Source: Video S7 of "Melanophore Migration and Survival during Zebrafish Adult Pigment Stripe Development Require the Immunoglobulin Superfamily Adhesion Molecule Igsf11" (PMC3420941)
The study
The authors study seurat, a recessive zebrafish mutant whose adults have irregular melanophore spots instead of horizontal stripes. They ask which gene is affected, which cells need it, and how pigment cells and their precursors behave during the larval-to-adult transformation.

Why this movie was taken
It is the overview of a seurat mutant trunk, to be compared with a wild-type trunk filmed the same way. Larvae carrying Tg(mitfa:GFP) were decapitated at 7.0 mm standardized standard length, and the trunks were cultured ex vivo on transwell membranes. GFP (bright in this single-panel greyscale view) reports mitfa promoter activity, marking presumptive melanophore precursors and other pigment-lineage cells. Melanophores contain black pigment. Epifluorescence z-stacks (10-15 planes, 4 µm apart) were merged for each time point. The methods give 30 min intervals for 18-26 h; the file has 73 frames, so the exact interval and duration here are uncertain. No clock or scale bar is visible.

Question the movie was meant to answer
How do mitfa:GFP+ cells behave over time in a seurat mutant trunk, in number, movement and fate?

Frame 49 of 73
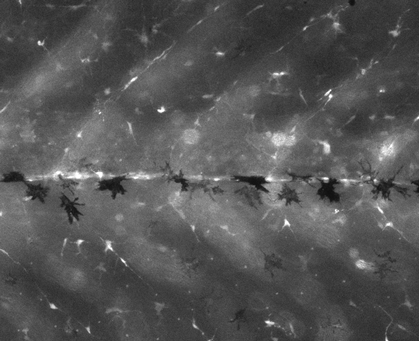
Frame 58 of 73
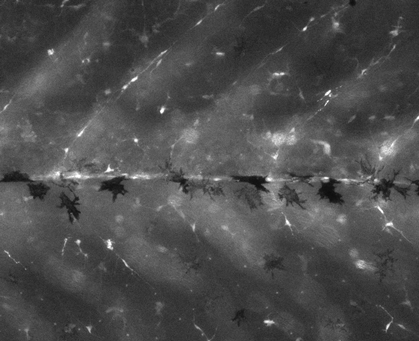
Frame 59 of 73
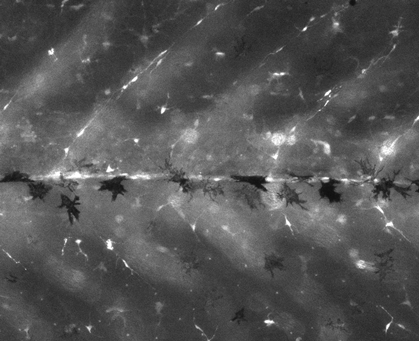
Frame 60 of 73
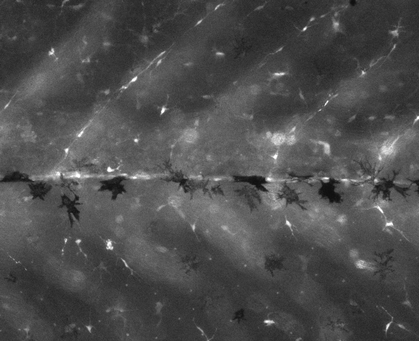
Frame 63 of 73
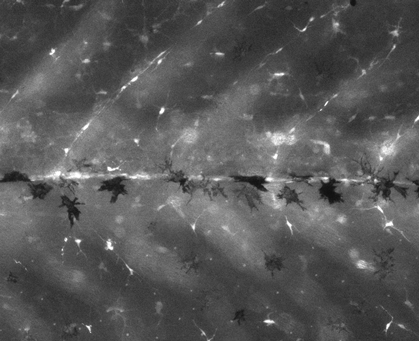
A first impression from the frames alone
GFP+ cells become visible next to deep-looking segmental patches and extend toward the myoseptum. Around frames 48-52 a faint slanted thread below one round patch becomes a compact V-shaped bright body, which then stays and brightens. Beside the next patch, a curved faint line gradually becomes two bright spindle-shaped segments by the end. No nearby bright cell is seen moving in. Possible explanations are emergence of a precursor from a deeper layer, rising mitfa promoter activity in a cell already there, or focal drift. Arrival or switch-on of precursors would offset the losses and matters for the unresolved question of number.

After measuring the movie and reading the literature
Pigment-cell precursors gradually appear in a mutant trunk
In one cultured zebrafish mutant trunk, a few fluorescent pigment-lineage cells slowly come into view beside the segment boundaries; whether they rise from deeper tissue or simply brighten cannot be told, and a slow change of focus accounts for at least one of them.

The test that would settle this, separate focal planes, cannot be run: the movie is already merged. Emergence from deeper tissue is therefore an inference, not something seen.

Adult zebrafish pigment-cell precursors are known to sit on nerves and inside muscle and to move out to the skin. The first reader saw such cells becoming visible beside segmental patches in a seurat mutant trunk.

What is seen: three bodies at two sites. The V-shaped body below the double patch rises smoothly from about frame 35, not frames 48-52, from a weak edge already there. It stays within 2 pixels while its light roughly triples. At the right-hand patch, a rod visible inside the patch by frame 35 slides along an oblique line, mostly in frames 57-63. It moves dorsally, opposite to the title. The third, lower body sharpens without gaining light.

Focus is the main rival. Round discs across the field shrink through the movie, which suggests the view moves deeper or the tissue flattens. A blur of that size explains the lower body. It fails for the other two, and for 12 of 13 gradual risers in this movie (4 of 6 in wild type), whereas only 1 of 60 bodies that were already bright gains as much light. Against my reading: the risers were chosen because they rise; several discs lose total light as they shrink, so they may not be pure defocus; earlier bodies dim, as a deeper view would make them; and scattering by overlying tissue is not modelled.

So at least two bodies probably change in themselves. Whether they approach the skin or raise GFP is untested. Their identity as melanophore precursors is also untested, since the reporter marks other pigment-lineage cells too.

Similar appearances occur in the wild-type overview, 6 against 13. With one trunk each, different depths in view, and no fixed wild-type focus control, the rates cannot be compared. Bright spots rise dorsally (41 to 56) but not ventrally (36 to 37), which speaks against a general gain of cells.

Fig. 8 of the source paper scores only velocity and death, and its legend states similar cell numbers. Budi et al., from the same field of work, filmed the same reporter in the same preparation and recorded 644 wild-type arrivals, many along myosepta, plus five mutants. Seurat did not turn up in that paper.

Verdict: an ordinary, already described kind of event, probably real in two of three bodies and partly a focus effect. That igsf11 is dispensable for recruitment is compatible with this movie but not shown by it.

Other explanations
(a) Focus or tissue shift alone. For: all usable discs shrink, lower body flat in flux, earlier bodies dim. Against: flux of V and 12 of 13 risers, travel of the upper body. 0.25-0.35 for V; about 0.8 for the lower body.
(b) GFP switch-on in a stationary cell. For: V is fixed and rises smoothly over about 30 frames. Against: nothing decisive; untested. About 0.3 for V. For the upper body, motion makes switch-on alone insufficient.
(c) Lateral arrival of a bright cell at V. No incoming cell seen. Under 0.05. At the left patch a moving cell is present, so (c) stays possible there.
(d) Gain or display artefact: 60 persisting bodies do not rise as a group. Under 0.03.

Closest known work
Nearest: PMC3098192 (Budi et al. 2011, opened). Same: Tg(mitfa::GFP) ex vivo trunks; about half of the cells arrived in the hypodermis during imaging (644 newly arrived of 1220 wild-type cells), from myotome margins, near the horizontal myoseptum, or within myotomes, typically along vertical myosepta; process preceding cell body (Fig. 7C); migration along nerves at vertical myosepta; arrivals also scored in five mutants. Differs: the find for 'seurat' and 'igsf11' returned no passage. Left as new: only that similar-looking appearances occur in one seurat trunk. Its movies and figures were not viewed.
PMC3420941 (source, opened): seurat motility and death.
PMC3098193 (search result only): perspective on Budi et al.

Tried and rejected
Patch texture as a focus monitor: uninformative, replaced by disc radius. Disc near (69,266): fit failed; first-window left-patch fit also off. The wild-type bright patch as a focus control: it moves (x 124-178) and is not a fixed disc, so wild-type focus stability is undetermined. Photometry of the left-patch line: background-dominated. Turnover from new minus lost spots (38 new; 18 of 70 lost in seurat; 24 new, 12 of 26 lost in wild type): rejected, since focus and motion feed both. Two single control bodies that dim were replaced by the 60-body control, as dimming could itself be focus.

